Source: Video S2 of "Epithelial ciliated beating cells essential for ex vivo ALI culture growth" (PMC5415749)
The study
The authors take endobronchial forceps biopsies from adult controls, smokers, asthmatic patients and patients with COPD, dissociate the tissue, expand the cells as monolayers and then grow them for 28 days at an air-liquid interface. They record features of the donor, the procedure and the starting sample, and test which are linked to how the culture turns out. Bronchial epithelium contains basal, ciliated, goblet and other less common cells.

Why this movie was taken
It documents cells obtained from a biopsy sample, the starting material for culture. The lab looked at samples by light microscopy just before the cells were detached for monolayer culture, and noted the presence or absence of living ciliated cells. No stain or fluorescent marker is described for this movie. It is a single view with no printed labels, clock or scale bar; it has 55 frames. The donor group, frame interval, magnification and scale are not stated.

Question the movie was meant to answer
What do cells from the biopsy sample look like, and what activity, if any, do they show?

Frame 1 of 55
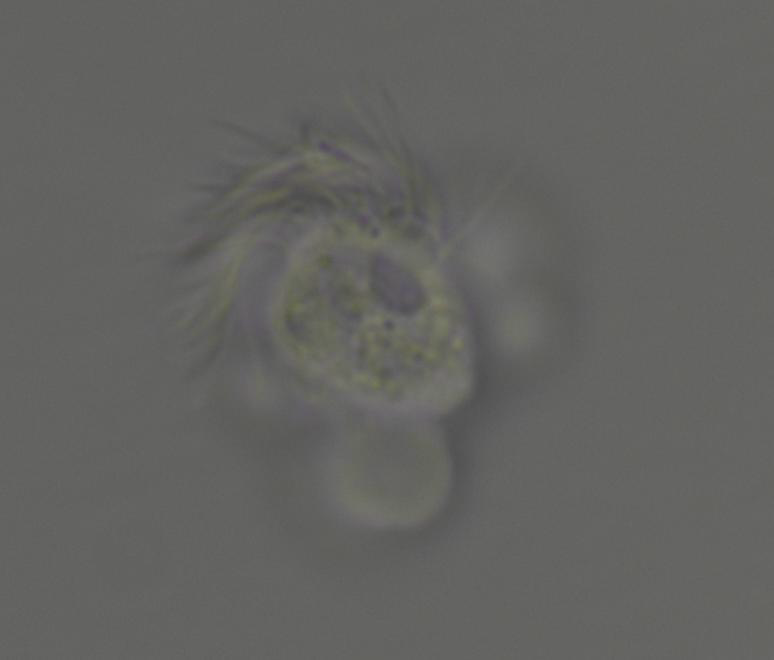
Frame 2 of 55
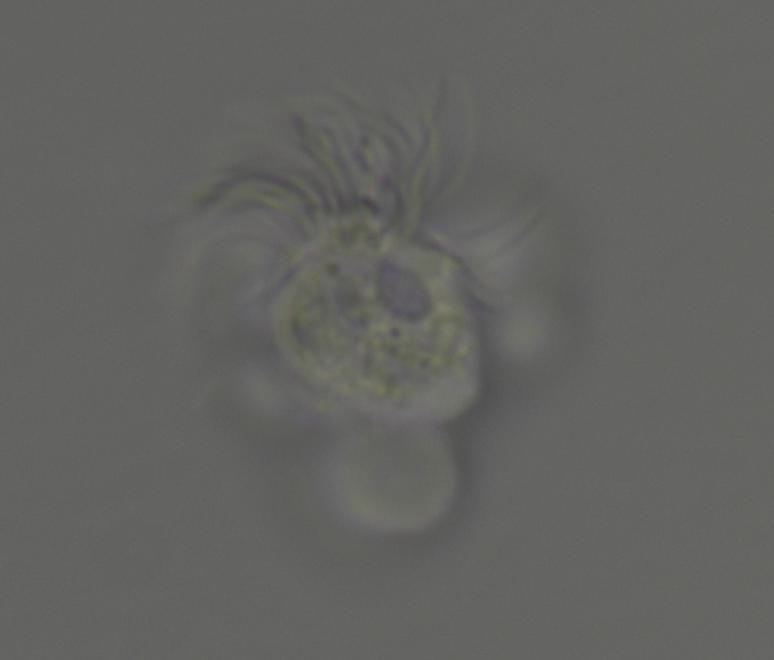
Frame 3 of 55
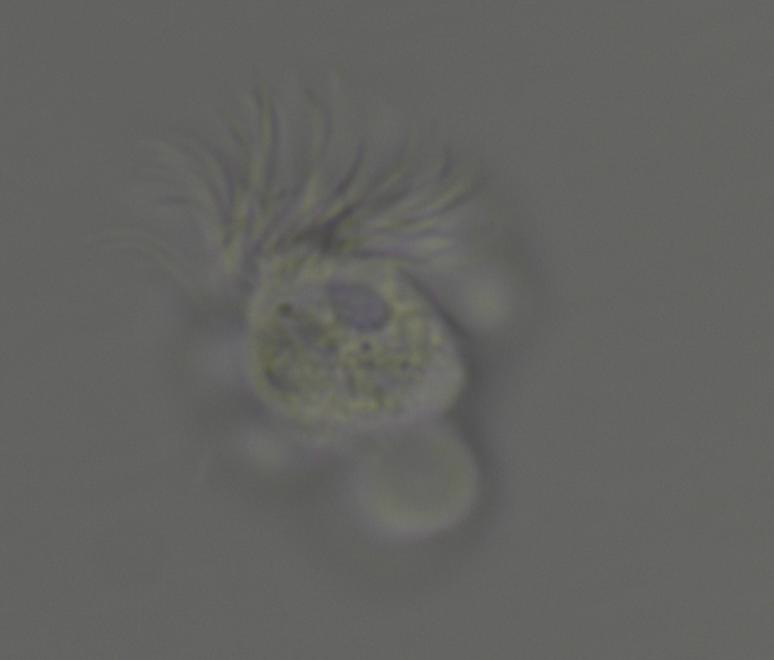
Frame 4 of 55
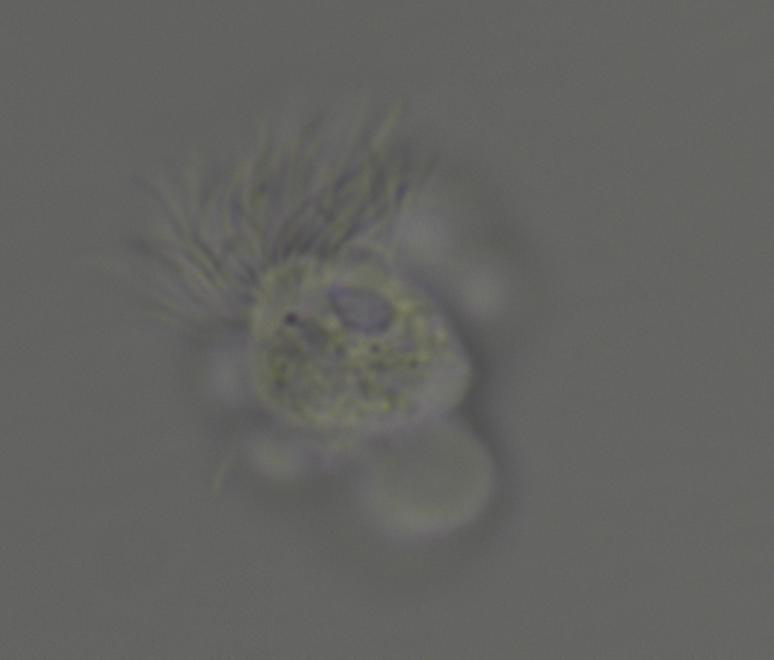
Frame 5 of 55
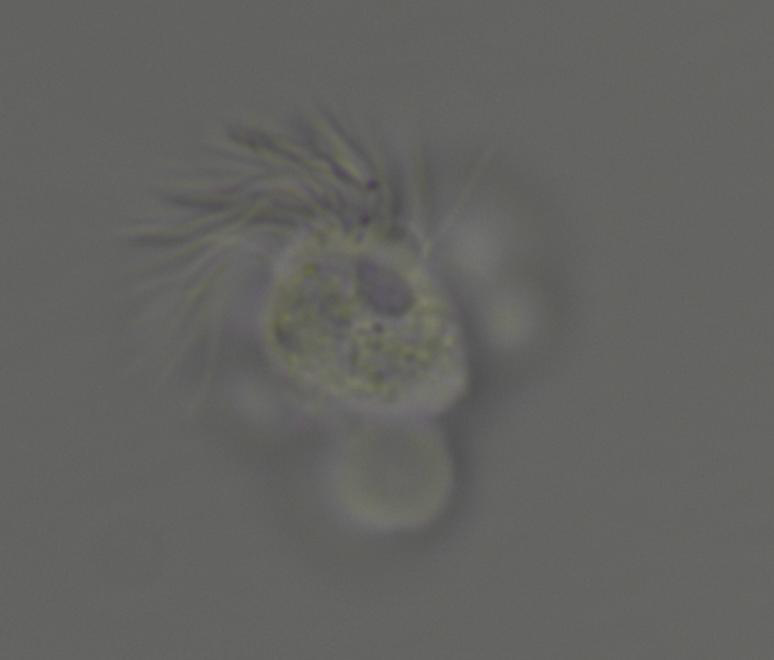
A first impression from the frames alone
No nucleus can be recognised in the beating body; it could be a partly or fully enucleated ciliated fragment, or its nucleus could lie in the attached sphere. Seen: no large, textured nucleus is recognisable at any point of the rocking cycle. The only discrete internal body is a smooth oval near the apex. The cilia give an internal ruler: when straight (frames 13, 22, 48) they look roughly four fifths as long as the body is wide. The oval is only about a third of a cilium long, and the sphere is about two thirds or slightly more. Known: human airway cilia are about 6-7 micrometres long, and detached ciliary tufts lacking a nucleus can keep beating (ciliocytophthoria). Inference: the oval would be only about 2-2.5 micrometres long, too small for a normal epithelial nucleus, which favours a vacuole or inclusion. The sphere, at about 4-5 micrometres, is closer to a small or condensed nucleus, though a bleb remains likely. If the body is enucleate, beating shows working axonemes and ATP but not a viable whole cell, which matters for scoring 'living ciliated cells'. A nucleus hidden by granules or out of focus is the simplest alternative.

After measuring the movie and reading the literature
Beating airway cell shows no clear nucleus
In one small beating airway cell no sharply outlined nucleus can be seen, but one could be hidden among granules or out of focus, so this movie cannot show that the nucleus is missing.

The tests that would decide this, a DNA dye and a z-stack, do not exist for the movie. What follows concerns one ciliated body.

Video S2 shows a small, vigorously beating ciliated cell or cell piece with granular cytoplasm, a smooth dark oval near the cilia, and a larger pale sphere at the base. I aligned all 55 frames on the body. The oval is 71 x 45 px and cilia about 170 px; the sphere is about 0.7 cilium. Taking published hydrated cilia of 6.8-7.3 um, the oval would be about 3 x 2 um, an inference without a scale bar.

Video S1 is the positive control: a contour search finds a round nucleus about 120 px across with a score of 2.8. In S2 it finds only the oval strongly. A sharp nucleus like that one is absent from the imaged plane in 1 of 1 body. That part of the observation is confirmed.

The step to 'no nucleus' fails on sensitivity. The S1 nucleus pasted into S2 was lost at full contrast with 8 px blur, or at half contrast with 4 px blur. An S1 neighbour, probably nucleated, shows only a pale rimless zone that the search also misses. S2 further contains a rounded mottled domain about half a cilium across, stable through rocking. It scores slightly above the best of four S1 background areas (1.46 against 1.28), and its outline holds away from the cortex (85-87%). It is a candidate nucleus, chosen after searching, and smaller than the S1 nucleus.

The sphere is smoother (0.26) than the S1 nucleus (about 2.0) and sits among other defocused round bodies, which favours a bleb. But once the S1 nucleus is blurred to the same edge width its texture is only 0.46-0.77, so a nucleus in the sphere is not ruled out. The oval is most likely a vacuole or inclusion; a condensed nucleus is not excluded.

The paper's text, Figs 1-3, Additional file 1 and Video S1 do not address nuclei or fragments in this cell. It does leave open whether beating is an index of viability. Ciliated cytoplasmic remnants are already reported in bronchial secretions (PMC4077114). My judgement: a blebbing cell with a hidden nucleus about 70%, an enucleate fragment about 15%, a nucleus in the sphere about 8%. Whether this cell lacks a nucleus cannot be told.

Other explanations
1. Enucleate or partly enucleate ciliated fragment (about 15%). For: no crisp nucleus, small body, blebs. Against: the negative is insensitive to blurred nuclei; a candidate nuclear domain exists. 0 of 1 body shown enucleate.
2. Nucleus in the attached sphere (about 8%). For: about 0.7 cilium, close to the ratio of the S1 nucleus (about 120 px; S1 cilia about 150-175 px by eye); a uniformly condensed or well-defocused nucleus could look this smooth (S1 nucleus blurred 10 px: 0.27, though with a wider edge, 17 against 13.5 px). Against: smoother than the edge-matched S1 nucleus, and other bleb-like bodies surround the cell.
3. The oval is a shrunken or condensed nucleus (about 6%). For: sharp, constant, darker than cytoplasm. At 6.8-7.3 um per cilium (PMC2790614) it is about 2.8-3.0 x 1.8-2.0 um. Against: about 0.6 x 0.4 of the S1 nucleus diameter; less textured (0.88 against 2.06). Its bluish tint differs from the S1 nucleus (-3, -5, +0.6 against -4.5, -4.6, -4.7 relative to background), but this is not a controlled test.
4. Compression, drift or splicing artefact: rejected.
5. Motile protozoan: not tested; human origin is taken from the captions.

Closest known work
Nearest: PMC4077114 (opened). It says detached ciliary tufts (ciliocytophthoria) can be confused with protozoa and that cytoplasmic remnants with cilia are frequent in bronchial secretions in obstructive disease and asthma. Same: the category proposed. Different: secretions, not dissociated biopsy; no live test for a nucleus. Left as new: nothing demonstrated; only the untested possibility that one 'living ciliated cell' in a biopsy score is such a remnant.
PMC3996290 (passages): criteria for telling ciliated bronchial cells from putative flagellates; a stained ciliated cell shows a clear nucleus. Not about enucleation.
PMC2790614 (passages): hydrated cilia 7.3 um in nonsmokers, 6.8 um in smokers; ruler only.
PMC3487807 (passages): ciliated-cell detachment in bovine cultures; nuclei not addressed in the passages read.
Searches for anucleate beating airway fragments found no direct live demonstration; this covers only openly licensed titles and abstracts.

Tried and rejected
Circle and ellipse search for a nucleus: works on the S1 nucleus, misses blurred or faint implants and the pale zone of the S1 right cell, so its negative in S2 is weak. Random-placement null for contour coverage (maximum 0.87) is not selection-matched; replaced by searches of 4 S1 areas (maximum 1.28). My earlier suspicion that the candidate contour is mainly cell cortex was not borne out. My earlier texture argument for a bleb was too strong; edge-matched blur shrinks the difference to two- to threefold, and single-frame texture (0.52-0.55) was not corrected for noise. Colour as vacuole test: uncontrolled focus and chromatic effects. Absolute scale: inferred from cilia only; S1 and S2 magnifications are not known to match.

